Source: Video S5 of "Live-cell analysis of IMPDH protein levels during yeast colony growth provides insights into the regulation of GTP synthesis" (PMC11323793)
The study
The authors grow budding yeast (S. cerevisiae) as a single layer in a microfluidic chamber with constant medium flow, and follow the level of Imd2, an IMP dehydrogenase (an enzyme of GTP synthesis), in live cells.

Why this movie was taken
It is the untreated condition, biological replicate A: strain KES002 in synthetic complete medium with no additions, at 30°C. Imd2 is tagged with GFP at its own gene; Nhp6a-TagRFP-T marks nuclei and is also used to help identify dead cells. Single panel, apparently a merge of DIC with GFP (green) and RFP (red); yellow would then be both signals, but the colours are not explained in the caption. One focal plane, 40× objective. Medium enters from the right and flows left. Images were taken every 30 min over about 50 h; no clock or scale bar is visible in the first and last frames.

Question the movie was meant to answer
How do the area covered by cells and the Imd2-GFP signal per cell change over time, and do they differ between places in the field?

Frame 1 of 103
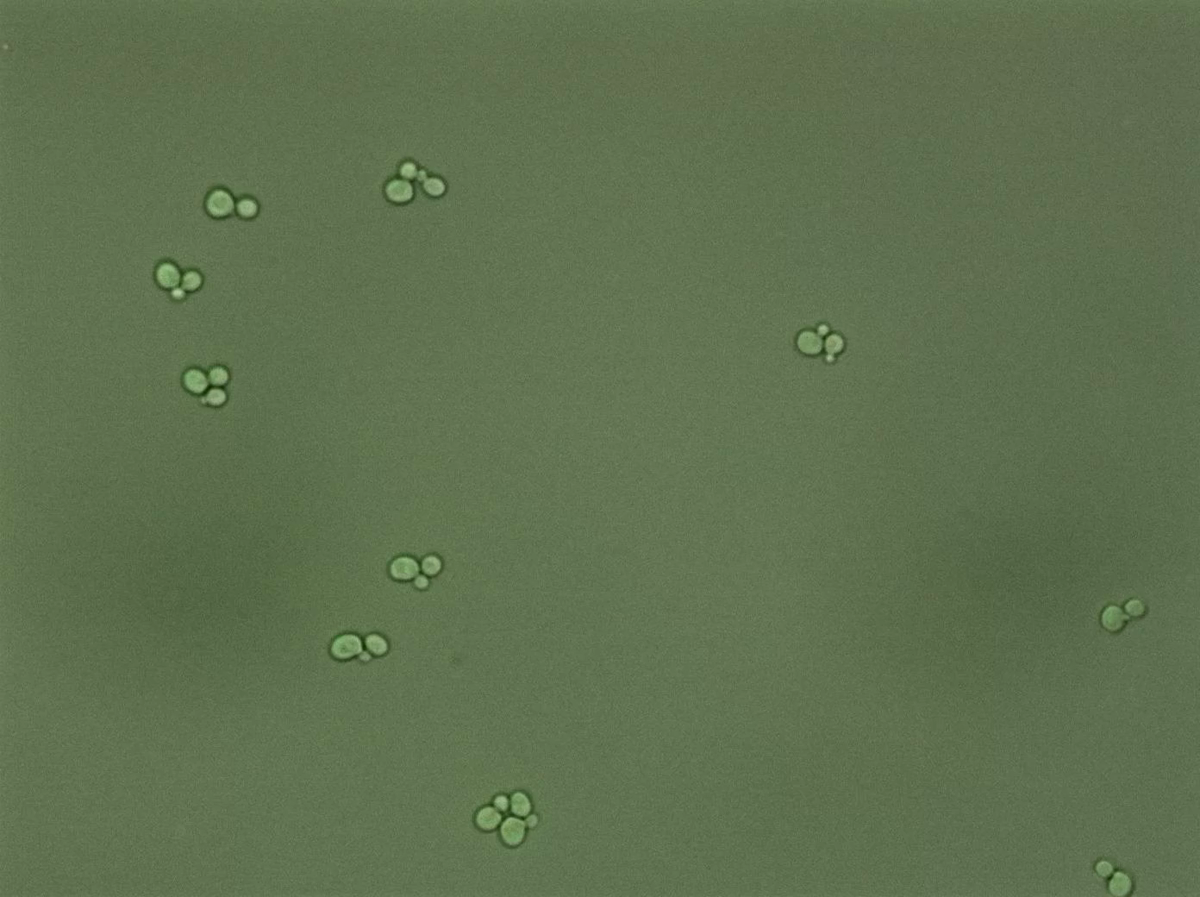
The system is a set of budding yeast founders, just beginning to grow into single-layer colonies under flowing medium. Imd2 is an IMP dehydrogenase, the enzyme that oxidises IMP to XMP and commits purines to guanine nucleotides, so dividing cells need this activity to supply GTP for RNA, ribosome and DNA synthesis. From other work, IMD2 is controlled by GTP itself: when GTP is plentiful, transcription starts upstream and ends early, and when GTP falls, a downstream start yields full mRNA. Imd2-GFP is thus an indirect readout of guanine-nucleotide demand, while Nhp6a-TagRFP-T marks chromatin. With no drug or additions, the experiment asks how Imd2 changes as cells multiply, crowd and perhaps alter their own local medium.

At this point about ten well-separated groups are actively proliferating: most consist of a large mother, one or more smaller attached cells and tiny new buds, with daughters not yet dispersed. Nutrients are probably nearly uniform because so little biomass is consuming them. Imd2-GFP appears modest and diffuse, slightly stronger in some larger cells than in their buds, though cell thickness and autofluorescence could contribute. Distinct Nhp6a-marked nuclei are not resolved in this merge, and no cell looks obviously dead.

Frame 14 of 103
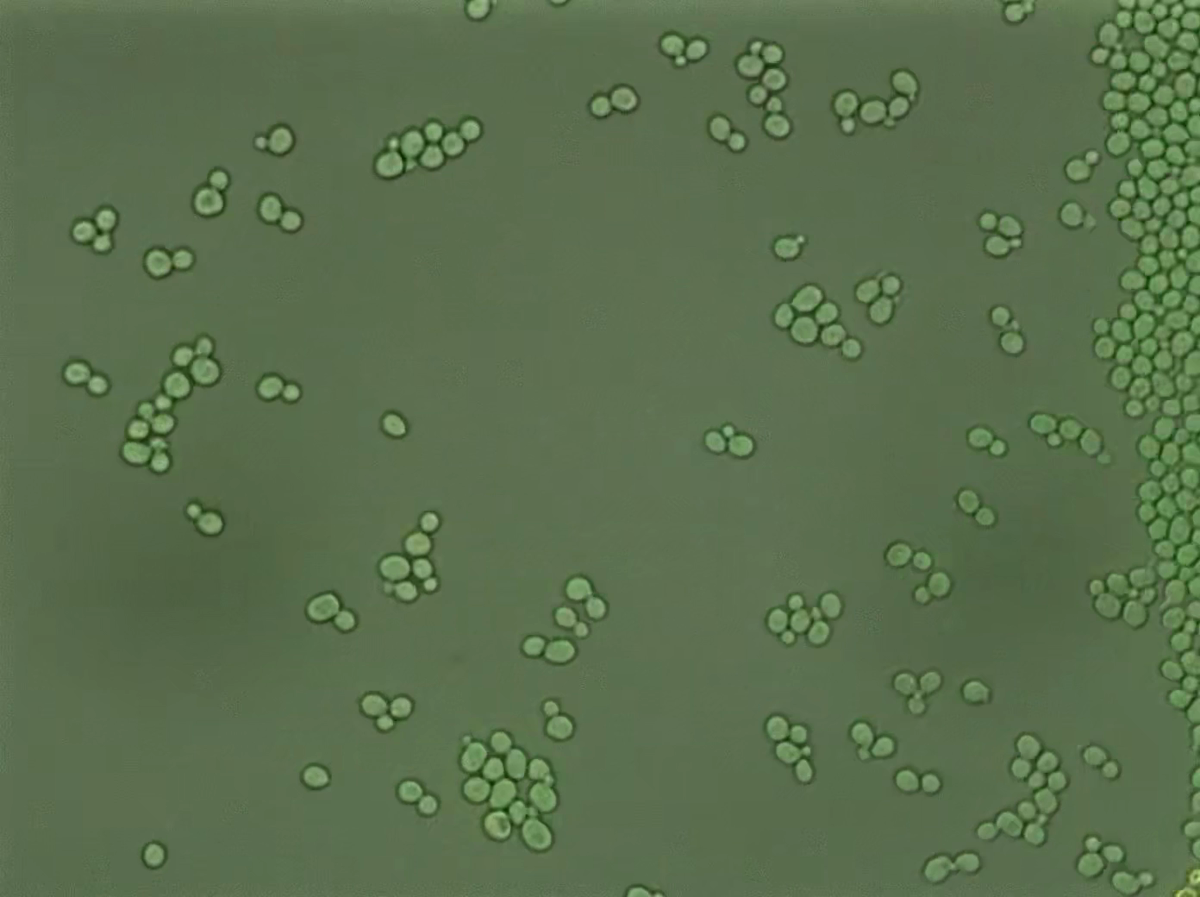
Over about 6.5 h the yeast keep budding, but the field fills by immigration as well as local division. The founder groups grow less than sustained division should allow: the large downstream cluster goes from about six cells to fifteen or so, while other groups lose members between frames. Large mothers are probably pinned by the chamber ceiling while flow carries off smaller daughters, so covered area underestimates division. Meanwhile single cells and budded pairs appear in empty space, mostly toward the inlet, and begin small clusters.

The sharpest change comes in the last hour, when a packed monolayer several cells deep enters from upstream. One hour is too short for the few cells at that edge to produce it, so a larger upstream colony is probably expanding, pushed by its own growth and helped by flow. What we see is its downstream edge; its inlet side meets fresh medium first, and it may deplete or condition that medium for the cells ahead. Imd2-GFP looks slightly stronger in the front, but packing is enough to explain that: guanine-treated cells of the same strain, whose Imd2 should be repressed, show much the same step when a packed front arrives. No clear induction is visible.

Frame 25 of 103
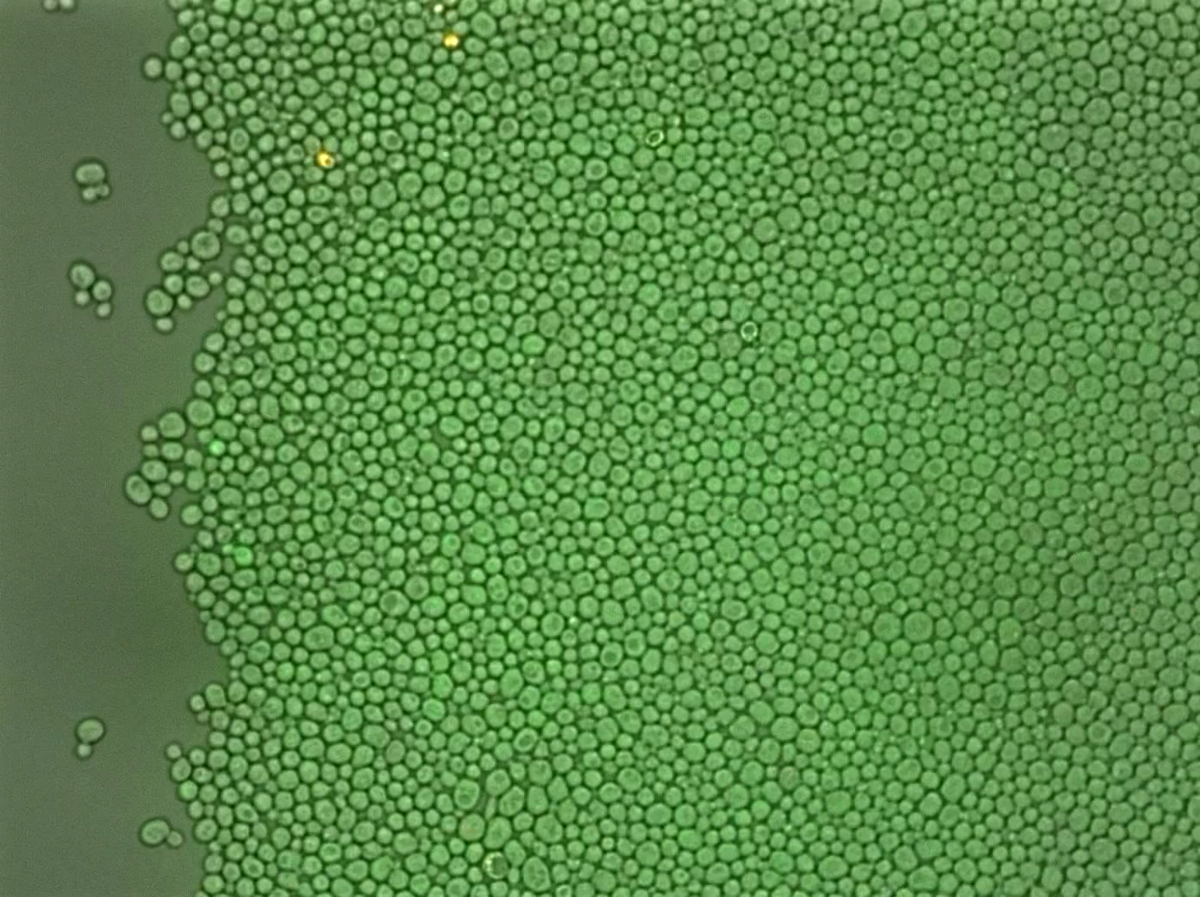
The upstream colony now takes over the field as a continuous monolayer, advancing downstream at a fairly steady pace over most of these 5.5 h after a slower start. Division across a deep zone of cells probably drives it, with flow helping. The founders contribute little: the downstream chain adds daughters, then loses several between frames. Large founders near the base of the field hold their place as the sheet closes around them, which supports pinning by the ceiling.

Imd2-GFP is now stronger inside the sheet than in isolated cells ahead of it, and weaker again toward the inlet. Packing accounts for part of this, because a guanine-treated sheet of the same strain also outshines its isolated cells. The sheet here goes beyond that level by a wide margin in its deeper part and only slightly near the inlet, so Imd2 itself is probably rising in cells that receive used medium. Lower GTP in those cells is the likely reason, though two movies can be compared only if they are displayed alike; their cell-free background and isolated cells do match. A few cells near the edge are distinctly brighter, showing real cell-to-cell variation. Two compact cells bright in both channels are probably dead and ride along with the sheet.

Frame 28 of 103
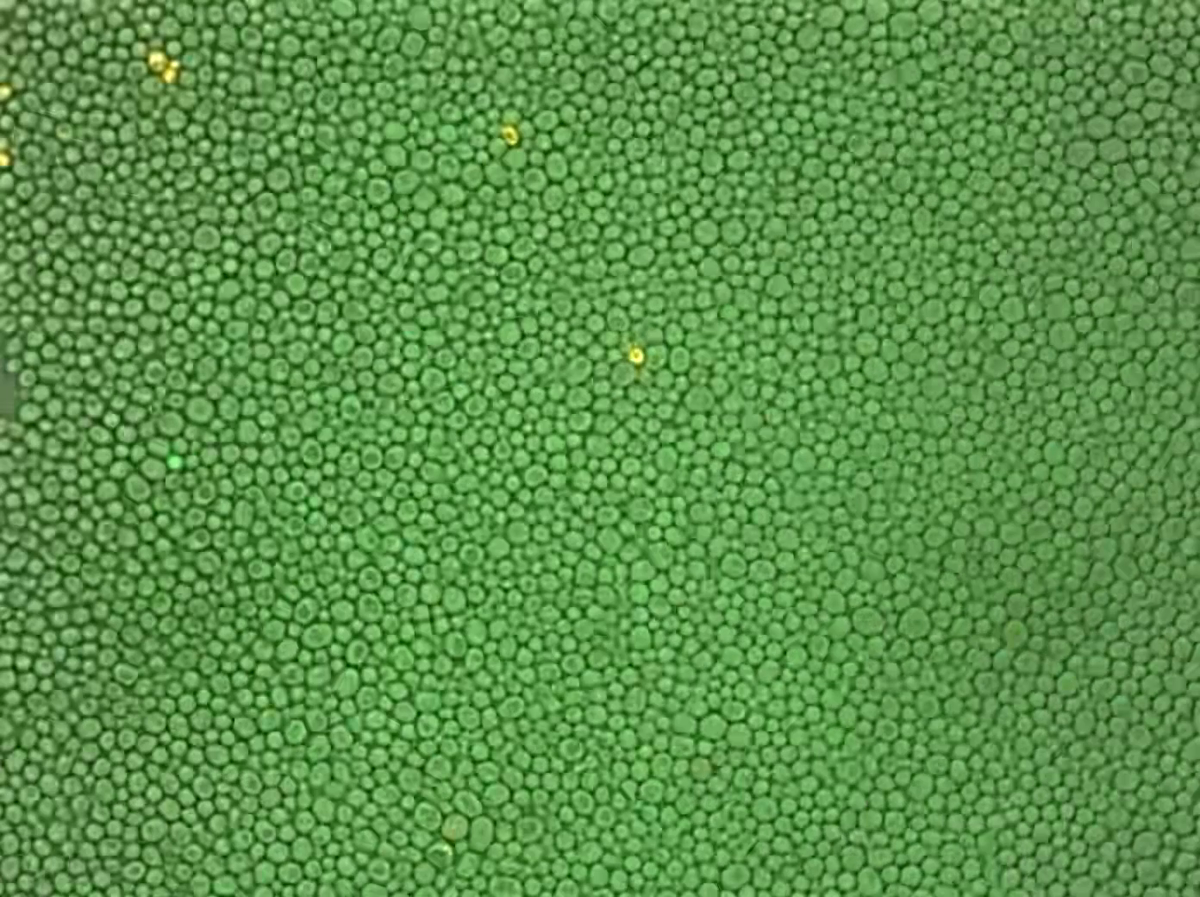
The yeast close the monolayer over nearly all of the remaining space within 1.5 h, leaving only a small gap at the downstream edge. Dead or dying cells act as tracers of the movement: those near the front travel two to three times farther downstream than those deep in the sheet. The sheet is therefore stretching along the flow, as expected if cells divide throughout it and their displacements add up; flow sliding it as one block would move them equally. A bright living cell near the front moves much less, so movement is uneven, perhaps because of pinning.

Two cells with pale outlines become bright in both channels within about an hour. They have probably died and turned autofluorescent, so this is not Imd2 induction.

Imd2-GFP is strongest mid-field and weaker toward both ends, even as cells move through. Uneven illumination is unlikely to make this pattern, since a filled guanine-treated sheet of the same strain is almost equally bright along the flow. The rise from the inlet to mid-field fits my used-medium explanation; the lower level at the downstream end does not by itself, but those cells have only just packed together, and a stable protein takes hours to accumulate. From now on, covered area can no longer report growth.

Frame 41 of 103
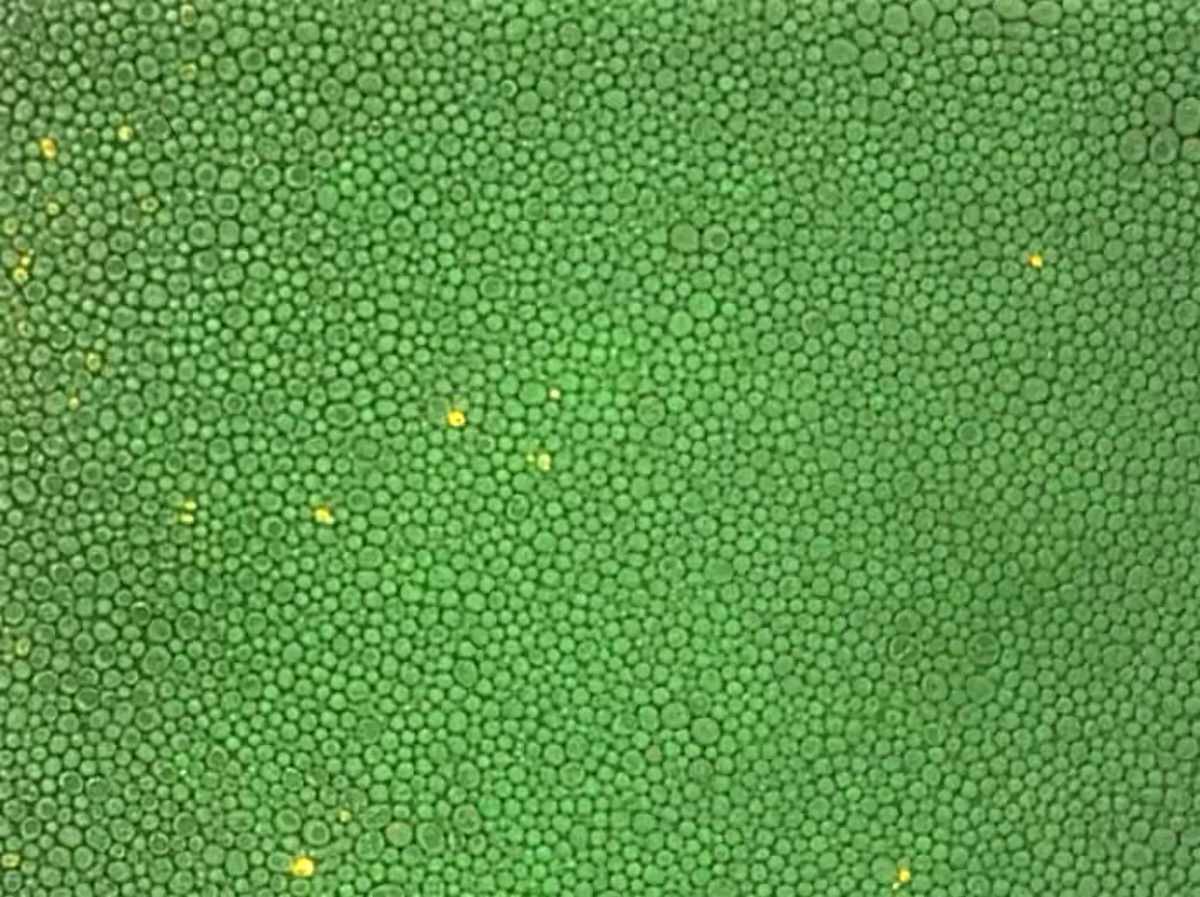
The full monolayer keeps growing and now pushes outward in both directions along the flow. Dead cells used as tracers move downstream in the downstream half, fastest near that edge, while two newly seen ones in the upstream half drift toward the inlet, against the medium, over the last few hours. Between them lies a nearly still zone upstream of mid-field. Division throughout the packed sheet would produce this divergence; flow alone would not, so I gave flow too much weight earlier. Large cells near the inlet barely move, probably still pinned.

Death is becoming more frequent but stays rare: cells bright in both channels appear mid-sheet, and a scatter of fainter ones gathers downstream in the last two hours or so. Crowding or used medium could contribute, as could accumulation of drifting corpses.

The one Imd2-GFP-bright cell dims as it drifts out, perhaps through dilution by growth. The sheet as a whole does the opposite: Imd2-GFP rises over these 6.5 h along the whole flow axis, keeps its maximum near mid-field, and there reaches about twice the background-corrected level of a guanine-treated sheet, which stays flat. The second untreated replicate rises in the same way. The crowded yeast are therefore probably inducing Imd2 moderately, as expected if upstream consumption lets GTP fall farther along the flow.

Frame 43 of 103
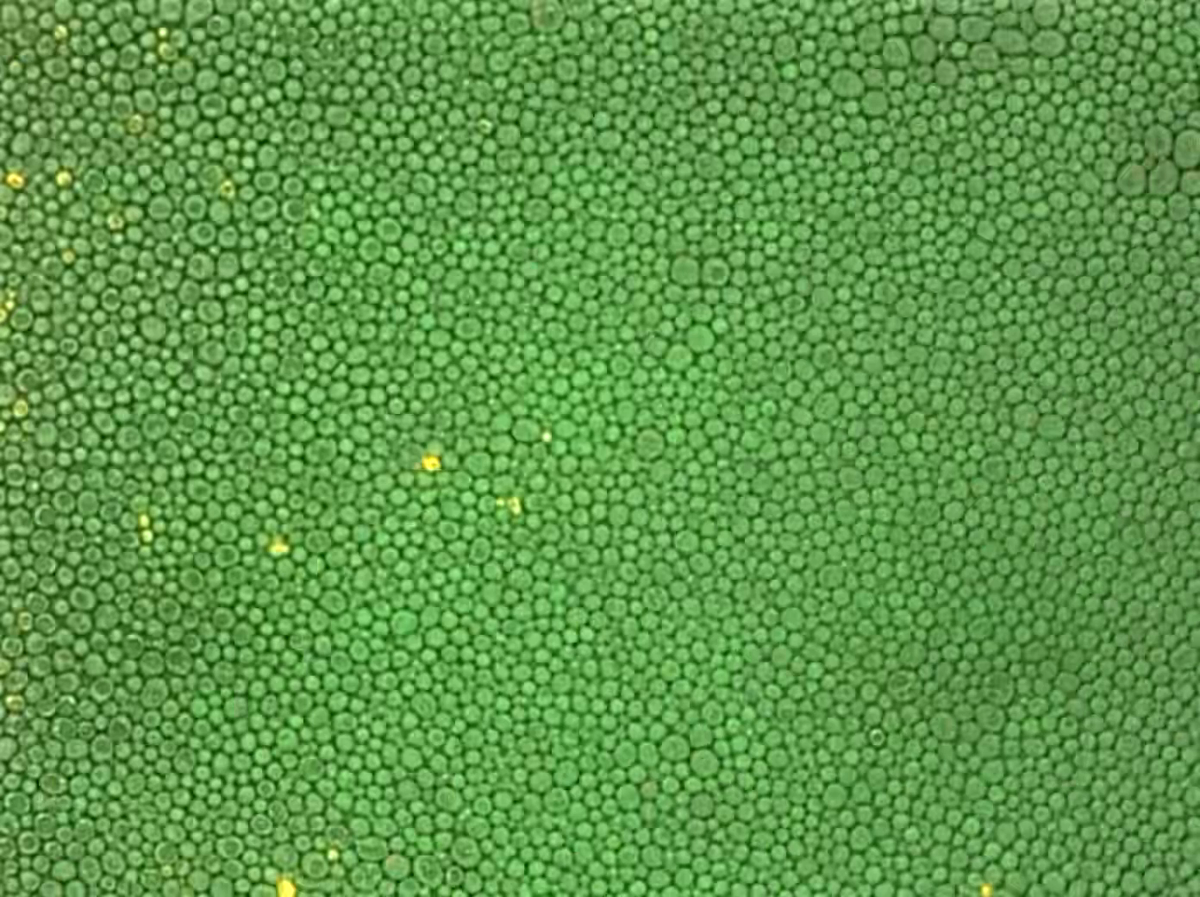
The full monolayer keeps dividing and pushing outward both ways, with no visible change in its Imd2-GFP pattern. Every cell also moves sideways across the flow by a similar amount, even the large, apparently pinned ones, mostly in one step. That is a shift of the field, so only movement along the flow is informative. In this hour, dead cells near mid-field drift downstream about one cell diameter and those farther downstream about two. Large mid-field cells stay put, and some cells near the inlet creep upstream, which supports growth spread through the sheet.

In the downstream part, one pale-outlined cell turns bright in both channels within about 30 min and stays so, probably a new death. One dead tracer in the upstream half disappears in the last 30 min. It may have been squeezed out of the focal plane or lost its fluorescence, so counting bright corpses could underestimate deaths.

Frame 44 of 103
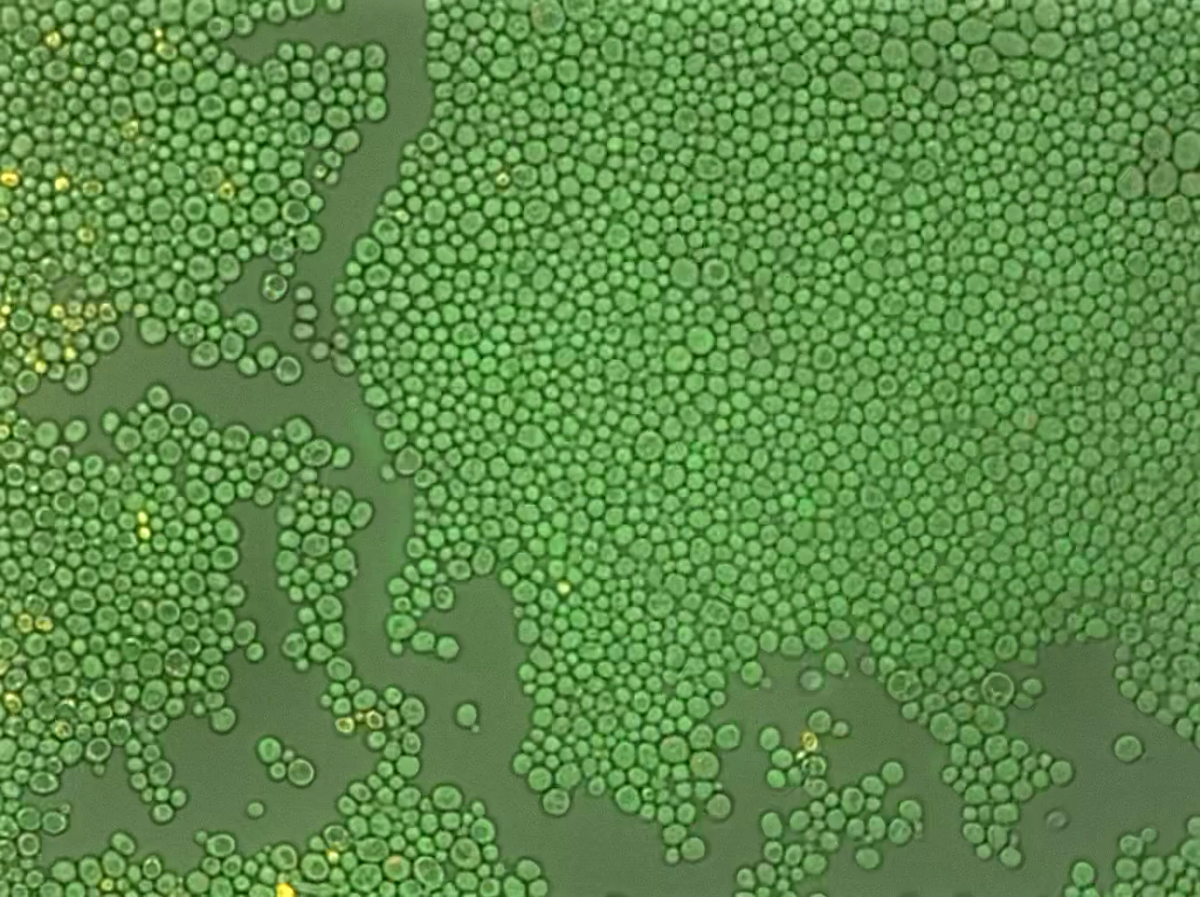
The monolayer breaks open within 30 min, and the yeast lose a large number of cells, roughly a sixth of those in view. Irregular channels now cut through the downstream third and along the base of the field. The upstream and central sheet is still packed, but mostly with different or rearranged cells: its large cells keep their places, while the small ones between them no longer match the frame before. Mass lysis is unlikely, since the gaps are clean, and the cells lining them look intact and mostly lack the two-channel signal of dead cells. Pressure built up by growth in the full chamber was probably released abruptly, perhaps with a flow surge or slight ceiling lift that flushed cells through; a handling disturbance is also possible. The other untreated replicate stays full at this age, so the rupture is not a regular stage of colony growth.

Several large cells at the gap margins hold their positions while smaller neighbours vanish, which strengthens the pinning idea. Prominent dead tracers from the central sheet are swept away too, while others downstream remain.

Covered area can change again, contrary to my earlier note, but this drop measures detachment rather than slower division. Imd2-GFP falls by about a quarter above background in the mid-field sheet and less near the inlet. Dilution by growth is too slow for that. Arrival of dimmer cells from the inlet side, or looser packing that adds less light from neighbours, is more likely.

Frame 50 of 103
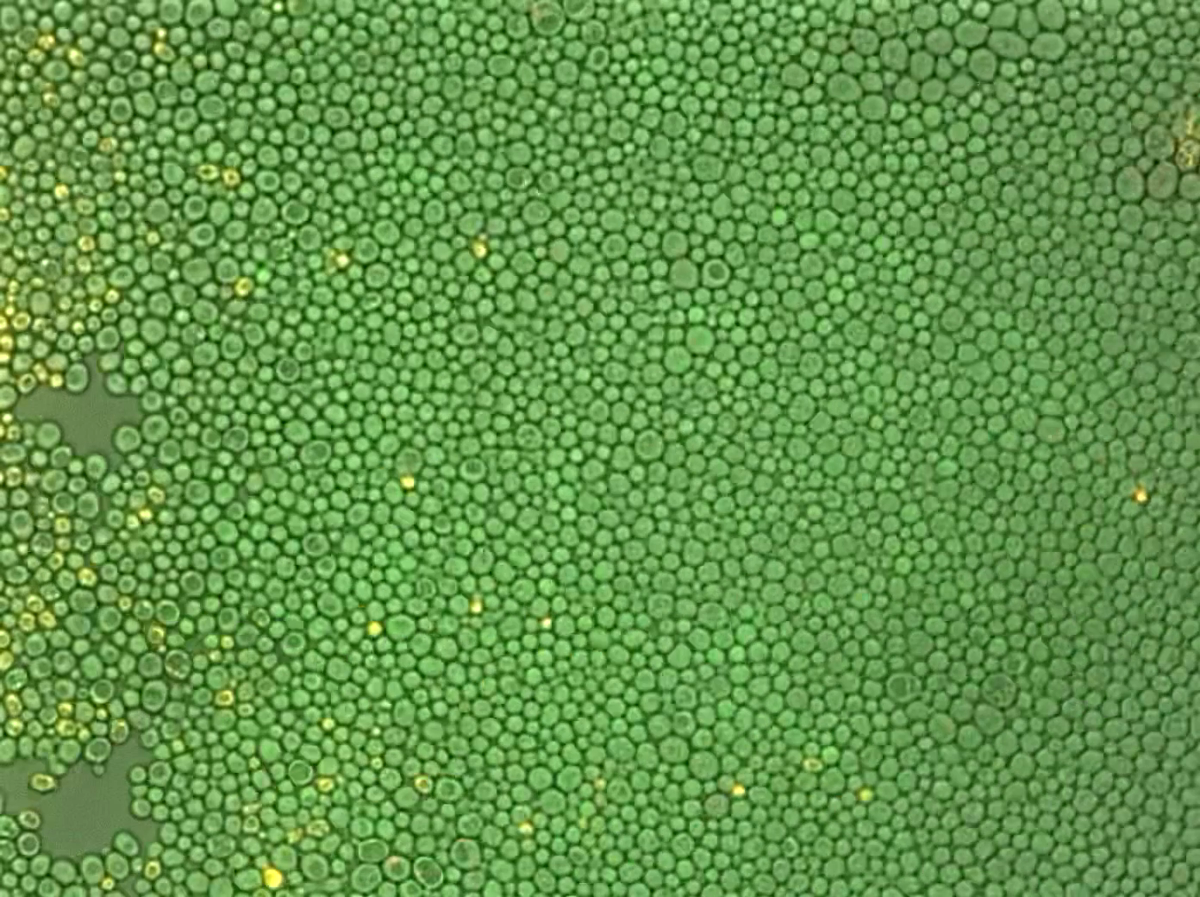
The yeast refill most of the gaps within 3 h, almost entirely by expansion of the packed upstream sheet. The gaps along the base toward the inlet close in about 2 h. One dead tracer near the inlet moves sideways toward that opening, then slows once it fills, as expected if growth pressure pushes cells into free space.

Downstream cells behave differently. Isolated cells and small clumps bordered by open space hardly move, enlarge or bud for about 2.5 h, and those gaps shrink mainly as the sheet pushes in. They also look more granular, and two-channel-bright dead cells become more common there. Growth is probably near arrest because upstream cells deplete or condition the medium, though damage is possible. My earlier claim of division throughout the sheet was too broad.

Imd2-GFP recovers part of its loss in the refilling mid-field sheet. It is only slightly weaker in the slow downstream cells, and still above the level of a guanine-treated sheet, so near arrest does not mean that Imd2 is switched off. Fewer packed neighbours could explain the small deficit. At the inlet edge, a large pinned cell and a few small neighbours gain both signals within an hour of the rupture and then brighten, probably dying.

